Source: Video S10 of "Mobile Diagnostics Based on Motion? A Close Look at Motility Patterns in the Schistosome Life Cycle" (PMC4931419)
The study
The authors ask whether the way parasites move, recorded with simple phone-based microscopes and analysed by computer vision, could help diagnosis. They use old recordings of schistosome life stages and new phone recordings of two harmless model organisms.

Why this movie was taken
Paramecium (species not given, from an aquarium shop) serves as a safe stand-in for the ciliated schistosome larva, the miracidium. The organisms swim in a 100-mL water sample in a glass jar, untreated and unlabelled. They were filmed with an iPhone 4S fitted with a 4× objective, under dark field light from a flashlight, so objects appear bright on black. There is one panel. No fluorescent marker is used; the paper gives no meaning to the colours of the spots. The arrow in the first frame looks like a computer mouse pointer, not part of the sample. No clock or scale bar is visible in the first and last frames, and the frame rate of this recording is not clearly stated.

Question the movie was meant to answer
How do the Paramecium move through the water, and can individual organisms be followed in such a recording?

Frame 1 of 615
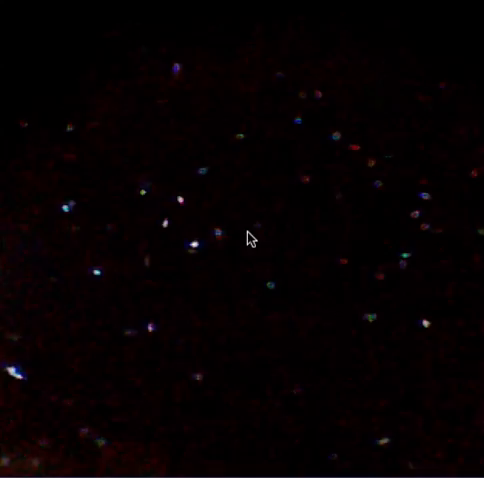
Paramecium is a single-celled freshwater ciliate, and it swims by beating thousands of cilia that cover its surface. In well-studied species, the cilia beat obliquely in coordinated waves, so the cell moves forward while rolling along a left-handed helix. Its membrane voltage controls steering: when the front end hits an obstacle, calcium enters through channels in the ciliary membrane, the beat reverses, and the cell backs up, turns and sets off again. A ciliated schistosome miracidium also swims by ciliary beating, which makes Paramecium a safe stand-in. The movie asks whether such swimming can be followed cell by cell with a phone.

Here several dozen light-scattering bodies are spread singly through the water, with no dense aggregate, as expected of free swimmers that are neither crowded at a food patch nor attached together. Most are probably Paramecium, though cilia, oral groove and nuclei are unresolved, and some could be debris. Some are bright and compact while others are faint, probably because the cells occupy different depths. One larger, elongated body near the edge could be a cell seen lengthwise, two touching cells or a particle. A single frame cannot show who is swimming; displacement in later frames will separate active cells from passive matter.

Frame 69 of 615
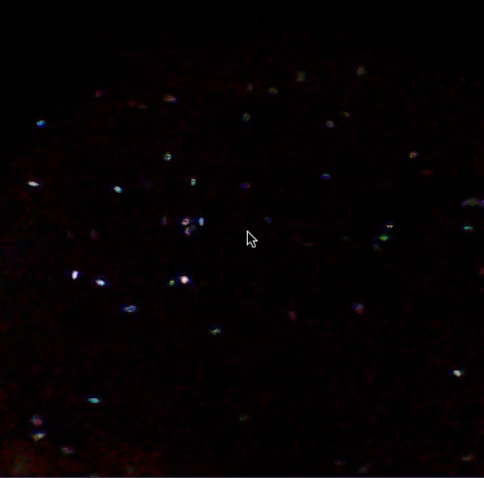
Paramecium is cruising independently here, each probable cell following its own heading rather than riding one shared current. On one side of the field, a bright cell travels steadily downward while a neighbour heads the opposite way. That neighbour ends beside another bright body that has been drifting slowly down, and on the far side a fourth glides obliquely outward. Several of these paths weave gently from side to side, with roughly 25 to 40 frames per swing. That is what the helical swimming known in Paramecium looks like in side view, and passive drift would not produce it. None of the bodies I can follow backs up sharply, so there is no sign yet of a calcium-triggered avoiding reaction. Convection at different depths could still carry neighbours along as they swim.

One bright body hardly moves: it may be a resting cell, debris, or a cell swimming along the viewing axis. The earlier elongated body was at least two objects, which separate early on and go different ways. Several cells also come close together near the centre, but in projection this may be crossing paths rather than contact.

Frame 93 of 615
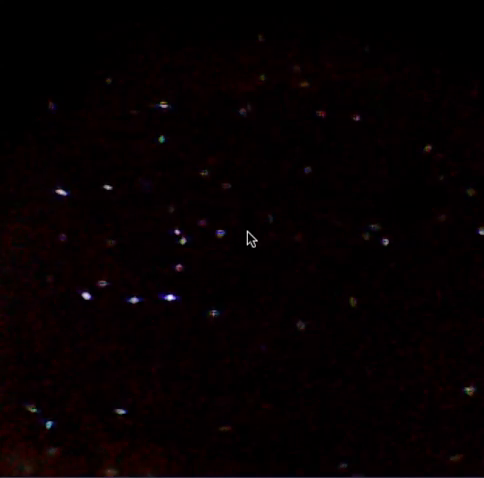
Paramecium keeps swimming forward and steers by gradual turning. Two bright cells that were heading downward bend smoothly, one toward the left and the other toward the right, and the long axis of each seems to swing round with its path, although horizontal flare exaggerates the elongation. That alignment fits ciliary propulsion along the body axis better than passive drift, though a shearing current could also rotate an elongated particle. The gentle arcs may be parts of wide helical paths or a slight bias in the ciliary beat. I see no clear backing up, so avoiding reactions remain unsupported.

Near the centre, two bodies merge into one brighter patch and then separate, probably passing at different depths. Their brief overlap shows no lasting attachment, but leaves it uncertain which cell is which afterwards. The side-by-side pair below also separates, its members leaving in opposite directions. The nearly stationary body dims without travelling, perhaps by moving in depth or changing its orientation to the light.

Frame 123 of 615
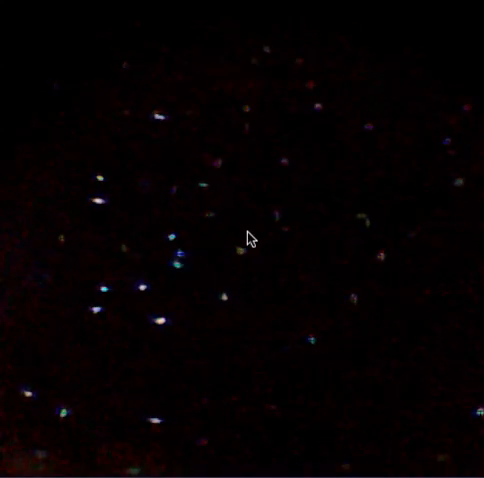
Paramecium continues to swim on separate headings, and one cell now makes the sharpest turn so far. In the bright group on one side of the field, this cell travels down, almost stalls, then leaves to the right, while its elongated outline changes from steep to nearly flat. In other work, a weak stimulus can turn the cell without any backward swimming (PMC9946239), so this is a candidate mild avoiding reaction. A helical turn or a swing through depth could look the same, and no obstacle is visible.

Nearby, two cells approach head-on, bulge sideways in opposite directions, pass and exchange places, then draw back toward their original line. The one coming from below almost stops advancing while they are side by side. Other cells keep an even pace throughout, so this slowing is probably real. The cells' cilia-driven flows may have deflected each other, though different depths or helical swimming could also explain it. Neither backs away.

Higher up, another approaching pair ends as one elongated patch, through contact or overlap.

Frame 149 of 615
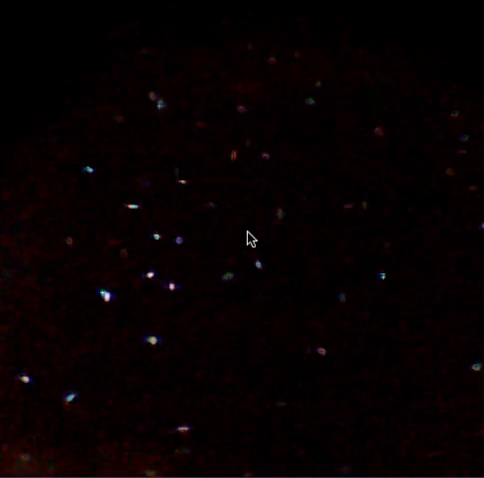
Paramecium is still cruising and steering by smooth turns, now including a turn toward a nearly still neighbour. In the bright group, one cell first heading right curves upward while its outline swings from flat to steep, then meets the almost motionless body above it. The axis following the path again fits ciliary propulsion. The two end overlapping, but they may lie at different depths, so neither contact nor attraction can be inferred. If the cell has hit something, a backing-up response may yet follow; none is visible so far.

The pair higher up that had become one elongated patch pivots to a steep angle and separates into two bodies, so that meeting was transient, not lasting attachment such as conjugation pairing. Below the group, one cell bends from leftward to downward travel, while two cells nearer the field edge swim upward. These changing, opposed headings argue against one shared current, though local flow may still contribute.

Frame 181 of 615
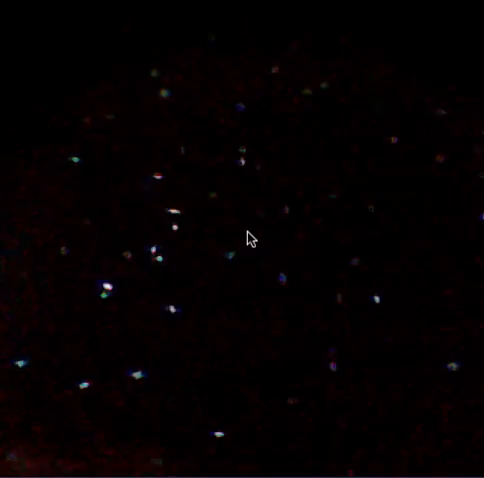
Paramecium meets a neighbour without any visible reversal. The cell that had curved up to the nearly still body does not recoil; it keeps turning and passes closely around that body, from below it to above it, while the space between them widens only slightly. This argues against a strong, calcium-triggered avoiding reaction. The cell may be swimming a tight arc, perhaps bent by the flow near its neighbour or by glancing contact, but at different depths the two may never have touched. The slower body shifts only a little, so whether it is alive remains unclear.

Steering elsewhere is still gradual. Lower down, one cell swims upward and then bends to the right, its outline turning from steep to nearly flat, again consistent with propulsion along the body axis. Above the close pair, a descending and a rising cell approach until they almost meet, while a third cell nearby continues downward. These opposed paths weaken the case for a single current.

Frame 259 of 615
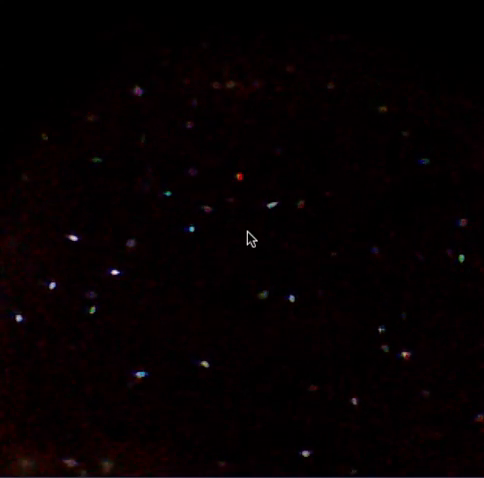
Paramecium sustains forward swimming through this interval, and many paths now undulate regularly as they advance. Among them are the cell that circled the nearly still body and now climbs away, several cells descending below the bright group, and one crossing low in the field. Each swing takes roughly 25 to 40 frames, which fits helical swimming better than random steering.

Close encounters leave no visible reversal. The descending and rising cells that almost met slip past each other and continue, one down and left, the other up and right. Ciliary beating probably stayed in its forward mode throughout, although cells at different depths may never have touched. One elongated cell crosses toward the centre along a shallow wave, with its long axis along its path, as self-propulsion predicts.

The nearly still body creeps sideways, then moves slowly downward as a faint companion becomes separate from it. It may be a live cell swimming partly along the viewing axis, but overlap blurs its identity, and drift remains possible.

Lower down, one bright cell leaves and fades, probably changing depth, while its left-hand neighbour arrives almost exactly where it had been. Individuals can therefore be followed, but only through closely spaced frames.

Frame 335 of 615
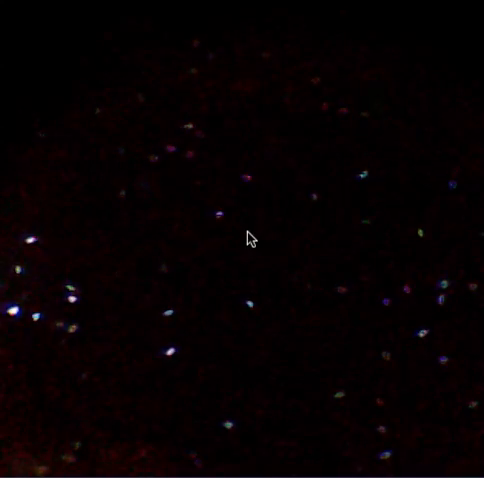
Paramecium keeps cruising forward on undulating paths, but individual pace clearly differs. Two cells below the centre both head left, yet the leader covers about twice the distance of its follower. The follower also advances in pulses, nearly pausing twice about 40 frames apart. It may be swimming a steeper helix or partly in depth, with its pauses marking the phase when it points along the view; weaker ciliary beating or a current layered with depth could add to the difference.

In the bright group, one cell climbs with a slight weave while its neighbour descends past it. Above them, another swims up and left, crests and curves down; its long axis tilts, flattens and tilts the other way along the arc. This again supports propulsion along the body axis, probably as part of a helix rather than an avoiding reaction.

Two encounters end without visible reversal. The elongated cell on its straight run overtakes a dimmer, slower body and continues at an upward slant. In the bright group, a cell merges with a faint neighbour, travels with it briefly, then two bodies separate, too blended to say which is which.

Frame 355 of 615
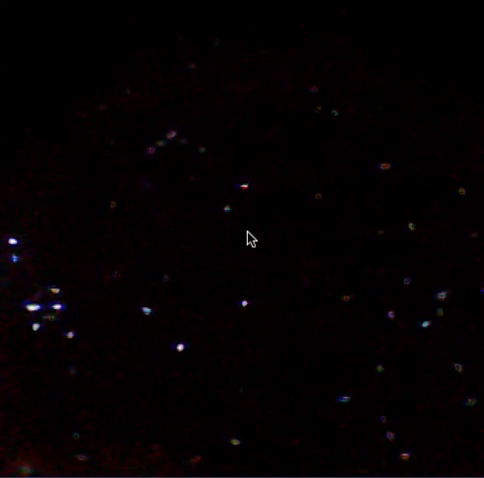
Paramecium still swims forward, and two paths here each show part of the wave expected of helical swimming. In the bright group, the uppermost cell swims left, dips, levels out and rises very slightly, while its long axis swings from slanting down along its heading to slanting slightly up. A second leftward cell, nearer the centre, shows a similar shallow dip and tilt. Because each axis follows its path, these are probably parts of wide helices seen side-on, although rolling is unresolved.

Within the group, the brightest cell runs right while a neighbour bends from downward to leftward travel, so the two close head-on with flattened outlines. They keep closing up to the last frame without recoil. Cells across the field hold an even pace, so neither of the two has yet responded visibly to the other. Just below, one cell descends while a faint body slips leftward and upward, again on opposed courses that a single current would not produce.

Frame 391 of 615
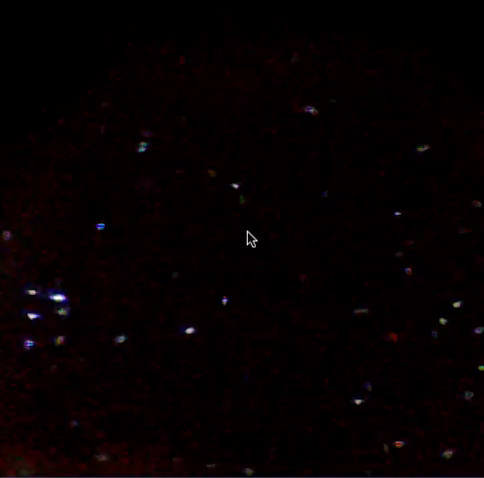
Paramecium resolves its head-on approach by passing, not reversing. In the bright group, the brightest cell keeps running right and slides above its oncoming neighbour, which dips below and continues left, until the two have exchanged sides. Neither recoils, so their cilia probably kept beating forward; the sidesteps could reflect flow between the cells, helical paths or different depths.

To the right of the group, two neighbours steer opposite ways. One bends downward and then left; the other climbs and then bends right. Each long axis goes steep and flattens again with its path, which fits propulsion along the body axis better than a shared drift.

A cell nearer the centre, the slow follower seen before, swims left, then nearly halts and edges upward as its outline becomes steep. It has paused in the same way at about frames 265, 305 and 345, each time resuming its leftward course. A pause recurring every 40 frames or so points to a fixed phase of its helix, when it swims largely along the view, rather than to repeated avoiding reactions.

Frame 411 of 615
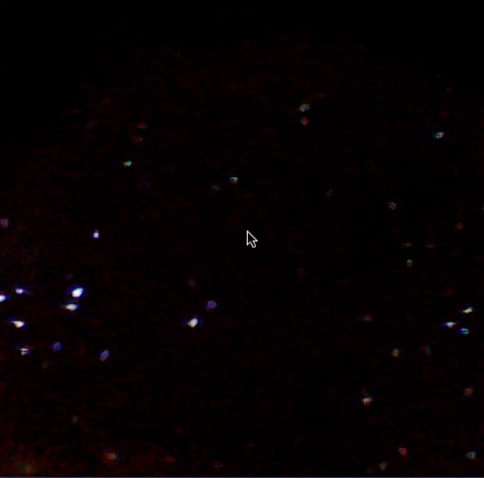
Paramecium keeps changing heading by gradual turns, and the cell that had nearly halted resumes swimming left and slightly down on its earlier heading, without backing up. An avoiding reaction usually sends the cell off in a new direction, so this recovery, like those after its earlier pauses, fits one turn of a helix.

In the bright group, the brightest cell bends from level rightward travel into an oblique rise as its outline tilts from flat to oblique. The dimmer cell beneath it moves right and slightly up too. Their shared direction could reflect similar steering or local flow, but other group members head left, so the group is not being carried as one.

Toward the opposite edge, two cells bend right while a third comes left between and below them. The leading gap narrows to little more than a body length, and the nearer rightward cell already slows before the two meet. Higher up, a single elongated patch resolves into two bodies, probably another transient overlap.

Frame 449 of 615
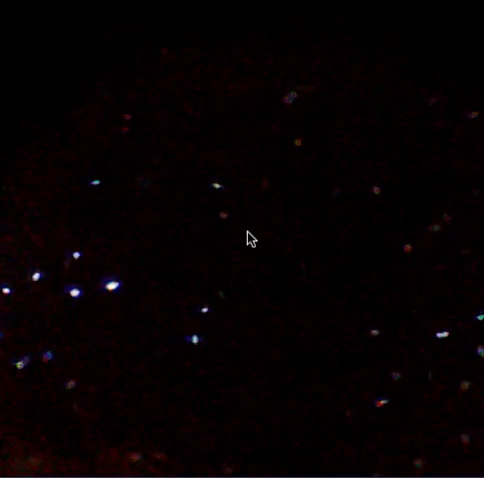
Paramecium gives its clearest candidate avoiding reaction here. The bright cell below the centre that has long climbed obliquely to the right reaches the end of its rise at about frame 415. It then slides back down and left along its own axis for about six frames, its outline still pointing up and right. Its axis then swings flat, it almost stops, and it sets off downward. Backing, pivoting and leaving on a new heading is the sequence that ciliary reversal produces in other work (PMC10206458). No touching neighbour is visible, so it could be spontaneous or answer an unseen stimulus; a tight turn through depth is not excluded.

In the bright group, the brightest cell keeps running right in a wave: it rises, levels off and rises again as its long axis tilts with it. The dimmer cell below barely advances; it climbs, edges left, then turns back right, like a helix seen nearly end-on. Beside them, an incoming rightward cell and a leftward cell merge and separate, and the rightward one bends steeply upward.

Toward the opposite edge, one cell has stopped advancing right while its oncoming neighbour is still more than a body length away; the two then form one elongated patch. Contact therefore did not start the stall.

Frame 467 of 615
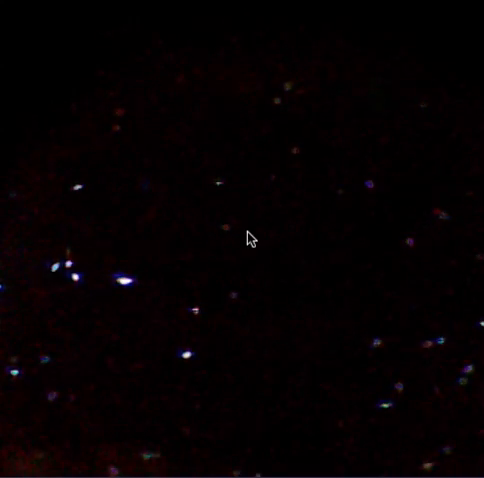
Paramecium keeps swimming forward, and three members of the bright group now converge while each is still turning. The left-hand cell moves right, levels out and then climbs as its outline goes from steep to flat to oblique. The cell below it climbs and curves from rightward to leftward, and the upper one descends to the left. Their separate approaches could be chance crossings of curved paths; contact and attraction remain unproven. The brightest cell continues right, its rise flattening into a slight dip as its axis levels, extending the wave that suggests helical swimming.

Toward the opposite edge, the elongated patch opens into two bodies, so that pairing was transient. Both now shift left, the left-hand one farther. Although overlap blurs identity, neither has resumed the earlier rightward course, which somewhat strengthens the case for a real change of heading in one cell. Ciliary reversal could cause it, but so could a turn through depth.

Higher up, another elongated patch separates into two bodies, again without lasting attachment.

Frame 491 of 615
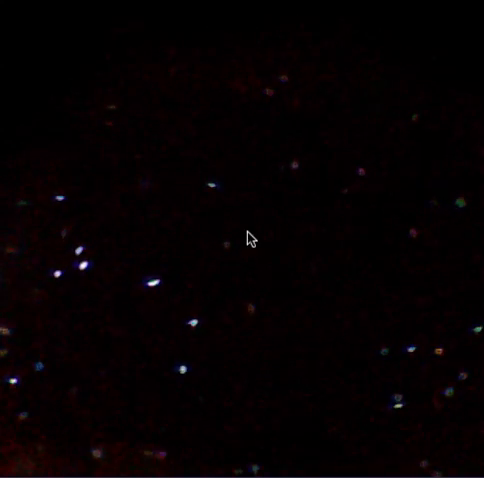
Paramecium resolves the three-cell convergence in the bright group without visible recoil or lasting attachment. The left-hand cell keeps climbing, then bends right over the descending cell, which slips beneath it and leaves down and left. Their outlines briefly touch, but each path continues smoothly, so passing fits better than rebound, perhaps at different depths. The third cell changes its curve from leftward back to rightward while climbing, its outline swinging with it.

The brightest cell dips, levels and rises again as its long axis tilts the same way. Repetition of this wave during rightward travel strengthens the case for helical swimming over random steering, though rolling is still unseen.

Toward the opposite edge, the separated pair now diverges: one cell continues steadily left, while the other slowly descends. The leftward cell is probably the earlier oncoming swimmer that has passed. If so, the other stalled and changed heading without sustained backing up, through a weak avoiding response or a turn into depth.

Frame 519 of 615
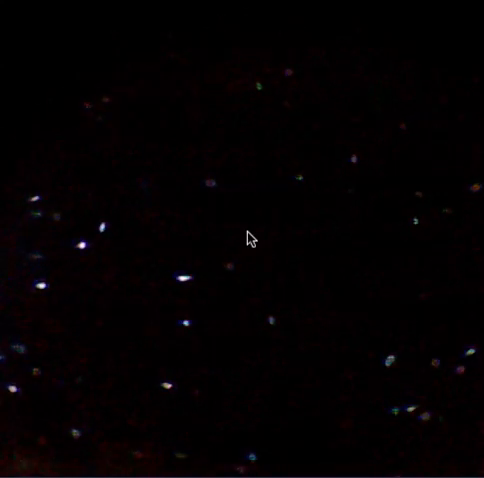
Paramecium keeps its forward drive here, and its long axis still follows its curving path, whichever way each cell is going. The brightest cell finishes its rise and runs nearly level to the right as its outline flattens, while a leftward cell above the bright group crests a shallow arc and begins to dip, its axis tilting over with it. Opposite headings with similar waves fit helical swimming, but rolling remains unseen. The two climbing cells separate: one swings right and then steeply up, the other drifts left before edging back right. The third continues down and left, confirming that their meeting was brief.

Below the brightest cell, the leftward swimmer that pauses periodically slows, stops and shifts very slightly right as its outline becomes compact. This pause comes about 42 frames after its last one, the same spacing as before. A regular helical phase, with the cell pointing largely in depth, explains this better than ciliary reversal.

Toward the opposite edge, one overlapping pair separates side by side while another merges as a leftward cell reaches a slow one; contact remains unproven.

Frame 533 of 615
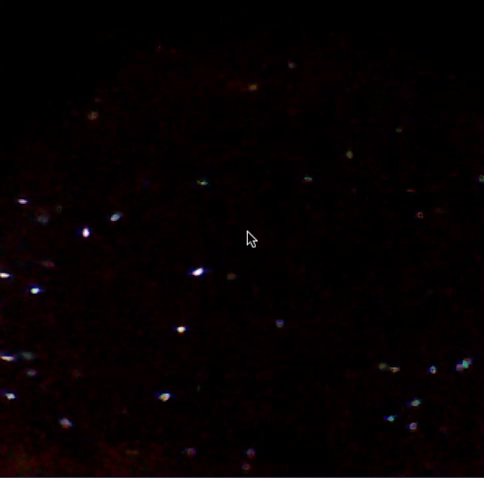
Paramecium's paused cell recovers its course on schedule, as it has after each earlier pause. The swimmer below the brightest cell first sinks while still compact, then drifts left again, never backing up in any sustained way. An avoiding reaction usually leaves a cell on a new heading, so a helix turning partly through depth fits better.

The brightest cell leaves its level run and climbs to the right as its long axis tilts up, repeating its wave once more. Its steepest rises have come about 40 frames apart. The two climbing cells also change steering: the leading one bends from steeply upward to the right, while the one behind turns from edging right to climbing, its outline becoming steep. Similar turns at different times suggest each cell's own swimming cycle rather than a shared current, though rolling remains unresolved.

Toward the opposite edge, the merged pair separates again without lasting attachment, while another two cells close together, possibly only in projection.

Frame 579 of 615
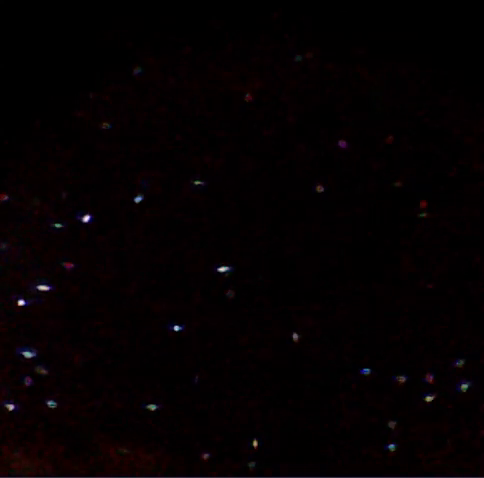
Paramecium keeps swimming forward past its neighbours. The recording repeats still images between about frames 537 and 575, so every cell covers only about half its usual distance here, and slow progress is not a response.

In the bright group, a cell entering from the field edge slants down to the right, then levels as its outline flattens. It passes above a cell heading down and left, and a gap stays between them, so no collision or ciliary reversal need be invoked.

The helical reading gains support. The brightest cell tops its rise and runs nearly level as its axis flattens. The trailing climber swings from up-and-left to up-and-right, its outline tilting over, while the leader climbs steeply and bends right. Different timing still suggests separate swimming cycles, though rolling remains unseen.

The periodically pausing cell drifts left, then pauses again, still compact. Allowing for the repeated images, this pause comes at its usual spacing, so it is probably the next phase of its helix rather than a weakening beat.

Toward the opposite edge, two overlapping pairs separate. In one, a member descends while its partner hardly moves, again without lasting attachment.

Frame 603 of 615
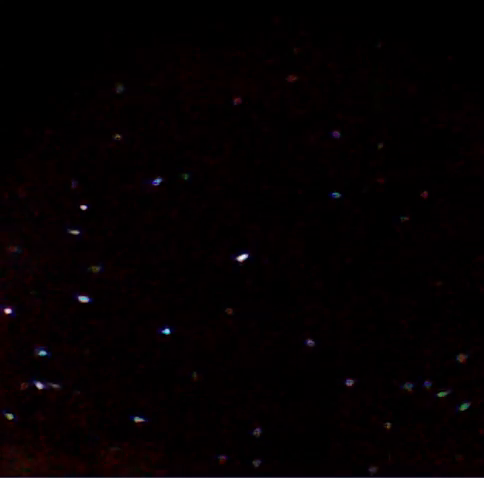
Paramecium keeps swimming on curving paths, and the pausing cell again resumes its course. Still compact, it sinks, then moves left and finally slightly upward, repeating the cycle it has followed since at least frame 265. That regularity fits turns of a helix partly in depth, and makes repeated ciliary reversals or a failing beat unlikely.

The brightest cell starts another rise as its long axis tilts up. The trailing climber swings from up-and-right to up-and-left before nearly stalling, compact, while the leader goes steep and then bends right. This repeated alternation supports helical swimming, with each cell at its own phase, but body rolling is still unseen.

Lower in the bright group, a climbing cell and a fainter cell descending to the right pass very close together. Each keeps its course, so there is no sign of an avoiding reaction, though they may be at different depths.

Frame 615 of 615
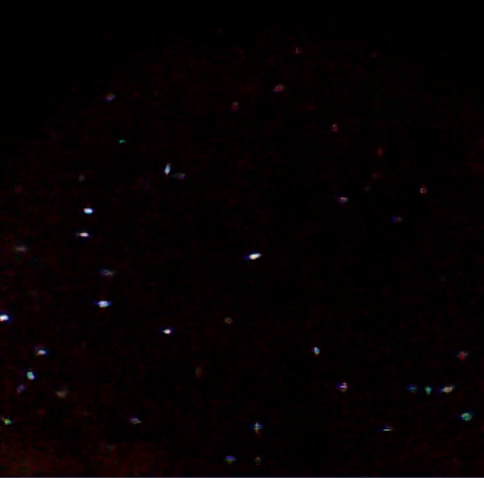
Paramecium ends the recording still cruising on separate, curving courses, with no avoiding reaction visible in these last frames. The close encounter low in the bright group resolves by passing: the climber continues up and left as its outline steepens, while the fainter cell descends right, and the space between them opens without recoil.

Propulsion along the body axis remains the best reading. The brightest cell's rise flattens into a nearly level rightward run as its tilt lessens, another shallow turn of its wave. A cell to its left slants down, then levels as its outline flattens, and another climber bends more steeply upward.

The compact, periodically pausing cell hardly moves again while its neighbours advance, at about the time its cycle predicts, so this is probably another helical phase spent swimming in depth.

Individuals can therefore be followed through closely spaced frames, though overlaps and depth changes break some tracks. Body rolling and ciliary beating stay unseen, so helical swimming remains an inference.

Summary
Paramecium swims by beating the cilia that cover it. In well-studied species the cell spirals to the left, and calcium entry reverses the beat (PMC9946239). Times here are frame numbers, because the frame rate is not stated and images repeat at about 537–575, so absolute speeds cannot be given.

From frames 1 to 69, scattered bodies proved to be mostly moving, on independent headings. Waves are already present then: 34 of 46 well-tracked stretches between 1 and 535 undulated more regularly than shuffled steps, with periods mostly of 25–45 frames. From 69 to 149, long axes swung round with curving paths, as propulsion along the body axis predicts. From 149 to 259, one cell met and rounded a nearly still neighbour, then climbed away. By 335, two cells heading the same way differed about twofold in projected pace. From 391 to 615 the brightest cell travelled right in a wave of about 40 frames. Another cell paused about every 42 frames from 265 to the end.

Cells repeatedly met and separated. One bright cell briefly backed up along its axis at 415–421, pivoted and left on a lasting new heading, the best candidate avoiding reaction. A second cell stalled and changed heading at about 403–491 without clear backing.

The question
The movie answers it partly. Paramecium swims mostly forward on separate, wavy paths, with body axis following heading (93, 149, 335) and probable helices throughout. Opposed headings and each cell's own phase argue against one shared current, though local flow and convection remain possible.

Individuals can be followed through closely spaced frames: the brightest cell is traceable from 391 to 615, and a few cells much longer. Widely spaced frames mislead, since one cell replaced another in nearly the same place by 259. Overlaps (93, 335, 449) and depth changes break tracks; in the authors' companion tracking movie of this field, labels pass 700 although only about 30–40 bodies are visible at once. Cilia, rolling, absolute speed and depth are unresolved, so the mechanism is inferred. No miracidia appear, so diagnostic value is untested.

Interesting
First, regular waves with matching axis tilt, each cell at its own phase, probably show helices in side view; the authors' companion movie reads them the same way. The periodic pauses (265–615) are probably the phase spent swimming in depth. I am fairly confident of the periodicity and moderately of the helix. Two-view tracking with visible rolling would test this.

Second, the isolated reversal at 415–421 matches the backing, pivoting and new heading of an avoiding reaction, with no touching neighbour. Such reactions can arise spontaneously from membrane-potential fluctuations (PMC10206458). Confidence is moderate, because a tight turn in depth could mimic it. Three-dimensional tracking with calcium or voltage recording would decide.

Third, cells often pass closely without recoil, and some sidestep (123, 181, 391). In other work, only about 10% of contacts with pillars trigger an avoiding reaction (PMC10206458), so quiet passes need not mean the cells never touched. Flow from neighbouring cilia may also deflect them, with low confidence because depth is unknown. A thin chamber with tracer particles could test this, compared with mutants lacking the calcium-driven reversal.

